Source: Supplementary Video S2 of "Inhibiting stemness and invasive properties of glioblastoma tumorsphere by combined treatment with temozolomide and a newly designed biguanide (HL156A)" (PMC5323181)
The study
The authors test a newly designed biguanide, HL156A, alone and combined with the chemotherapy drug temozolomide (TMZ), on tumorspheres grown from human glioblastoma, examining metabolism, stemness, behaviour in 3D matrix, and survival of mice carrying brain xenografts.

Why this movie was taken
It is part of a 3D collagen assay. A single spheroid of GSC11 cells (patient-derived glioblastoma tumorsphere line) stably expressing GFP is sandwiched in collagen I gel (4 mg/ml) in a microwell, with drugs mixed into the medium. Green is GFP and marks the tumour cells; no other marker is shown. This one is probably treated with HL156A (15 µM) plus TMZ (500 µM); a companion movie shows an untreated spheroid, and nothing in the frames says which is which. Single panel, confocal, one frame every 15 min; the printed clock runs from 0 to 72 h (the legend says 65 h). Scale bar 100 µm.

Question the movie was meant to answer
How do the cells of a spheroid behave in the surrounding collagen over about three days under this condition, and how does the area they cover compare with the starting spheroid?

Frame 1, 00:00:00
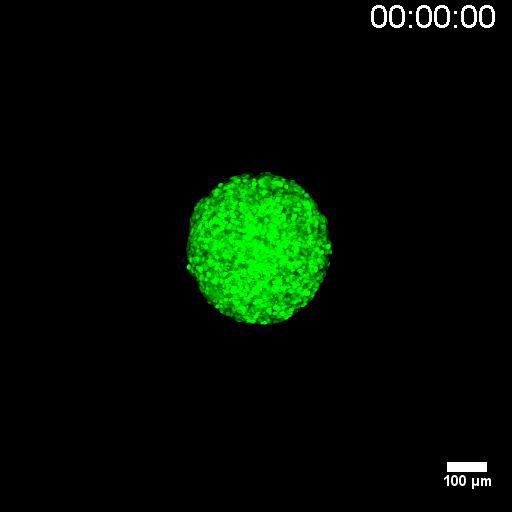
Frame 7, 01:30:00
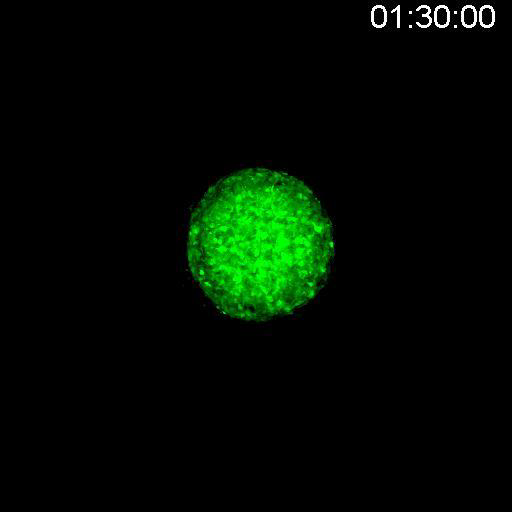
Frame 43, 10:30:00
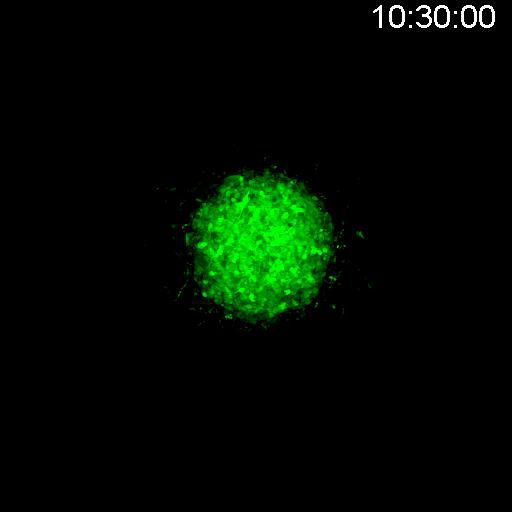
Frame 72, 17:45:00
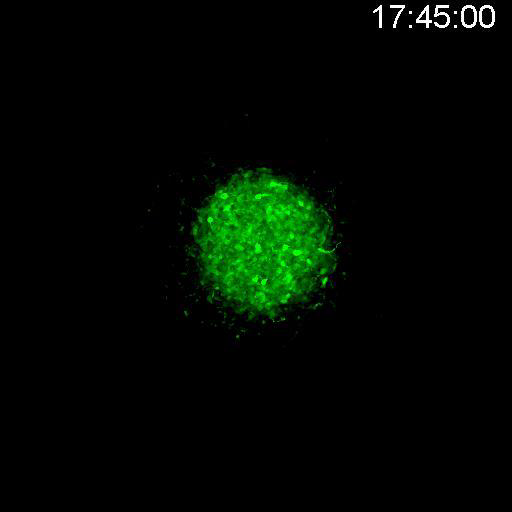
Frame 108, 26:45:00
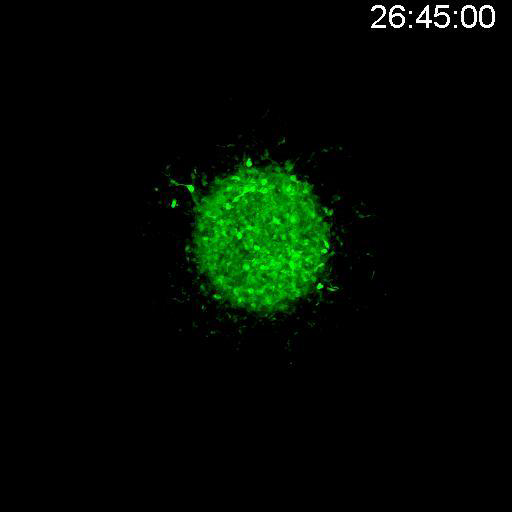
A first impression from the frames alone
A supposedly drug-treated spheroid behaves like the described untreated one. Seen: many single cells leave from about 19–25 h, move in bursts, return, and end 300–350 µm beyond a mass about 1.7–1.8 times its starting area. The legends are reported to link dispersed infiltration with the untreated state. Inference: either the file order is swapped, or the combination limits cohesive expansion while leaving single-cell motility intact, or even favouring it. The second possibility would matter because covered area and dispersal would then give opposite answers. One spheroid per condition cannot separate these.

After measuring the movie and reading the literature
The scattering tumour ball is the untreated control
The brain-tumour ball that sheds dozens of single cells into the gel was only presumed to be drug-treated; the paper's supplement prints this movie's last frame above the legend for the untreated control.

The riddle in this finding is why a drug-treated spheroid should behave like an untreated one. It does not: this is the untreated one. Page 3 of the supplement prints a still at 72:00:00 over the legend 'without treatment of drugs', and it is the last frame of the main movie, with the same pair of cells at upper left, the same pair at far right and the same round bright cells at lower right. Page 4 prints a still at 66:45:00 over the HL156+TMZ legend, and it is frame 268 of the companion, dark centre, notch and stray cell included. Both of two movies are thus placed. The assignment by file order was the mistake. The match is by eye, and I put it at 97%; what remains is the chance that the authors swapped both.

What the cells do was described well. From about 375 µm across, the compact mass hardly grows for a day, peaks at 1.84-1.96 times its starting area near 58 h, and ends at 1.64-1.82. At 72 h 34-62 detached objects lie in the gel, the farthest 332-344 µm from the mass. Shedding starts by 6 h rather than 19-25 h. Retreat of more than 30 µm occurs in 10 of 160 tracks; re-entry and bursts were not tested.

The treated companion has only 2-6 detached objects at 72 h, reaching 48-103 µm, though its mass grows proportionally more, 2.3-2.9 times. It is hazier. Blurring and dimming the main movie to similar texture leaves 38-51 objects; heavier blur leaves 17-24, and very low thresholds raise the companion to 13-14. Direction held, size did not.

Some measurements did not fit. The main movie's hull at 24 h, 1.4-2.2 times, is below the control value plotted, about 330%. And 'area covered' ranks the two movies either way: hull and farthest-cell outlines put the main movie higher, gap-closed and mass areas put the companion higher. The figure's numbers alone would not have settled which is which.

So the first branch of the reader's inference, a swapped order, is right, and the second, that the combination leaves or favours single-cell escape here, loses its evidence. That dispersal marks the control is what the paper says and shows in Fig. 5A. That area scores mix core growth with invasion is also known, as is growth slowing without loss of motility under temozolomide. One spheroid per condition says nothing secure about drug effect, and mechanism is untested.

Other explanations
(a) Main is the treated spheroid and the drugs limit cohesive expansion while sparing or favouring escape: about 2%. It now requires the authors to have swapped both printed stills and legends. For: mass and gap-closed area do rank opposite to hull and detached count. Against: checks, the legends and Fig. 5A.

(b) Main is treated but simply escaped inhibition: about 1%, ruled out by the same stills. It was worth considering because the HL156A+TMZ panel of Fig. 5A itself shows cells outside the mass, so dispersal by itself does not identify the control.

(c) The contrast between movies is optical (a statement about the observation, not the labels): unlikely to explain all of it. The companion is hazier, changes exposure or focus at frame 2 and brightens at about 54-58 h. Main blurred to about the same texture (s=1) and scaled to no more than companion brightness still gives 38-51 objects at 72 h vs 2-6; stronger blur (s=3) cuts main to 17-24, and thresholds of 2-3 grey levels raise the companion to 13-14. So the size of the contrast depends on optics, its direction did not in these tests. Different imaging depth was not testable.

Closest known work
PMC5323181 (source, opened): reports this very spheroid as the dispersed untreated control. Left as new: nothing beyond separate numbers for mass and escapees in one spheroid.
PMC2747547 (opened): nearest to the reader's second branch: TMZ slowed glioma spheroid growth with migration unaltered in U87MG and GaMG; different lines, migration on a dish, no biguanide; invasion into brain aggregates fell.
PMC6971071 (opened): already states that covered area cannot separate core growth from invasion, and compares area, length and detached cells (HT1080).
PMC7519913 (opened): niclosamide+TMZ reduces invaded area of GSC11/TS15-88 spheroids in 3D matrix.
PMC7827959 (opened): gossypol+phenformin+TMZ reduces invaded area of U87 and TS13-64 tumorspheres.
PMC12151665 (opened): protocol for measuring dispersion of invading glioblastoma cells (SF126).
Other hits not opened.

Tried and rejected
Identity from Fig. 5B alone: rejected, because the answer depends on the area definition (hull and farthest-cell outline put main higher, gap-closed and mass area put the companion higher). Thresholds 5-30 and brightness-relative: detached-count and 72 h hull ranking holds for those printed for both movies (a check was truncated before the companion). Companion hull near 24 h at threshold 5 spikes from one distant speck, discarded. Optical artefact: blur and dimming reduce but do not reverse the contrast. Splices: none in main; a jump at companion frame 2. Searches found no paper with opposite mass and dispersal verdicts for a biguanide in glioma (open titles and abstracts only).

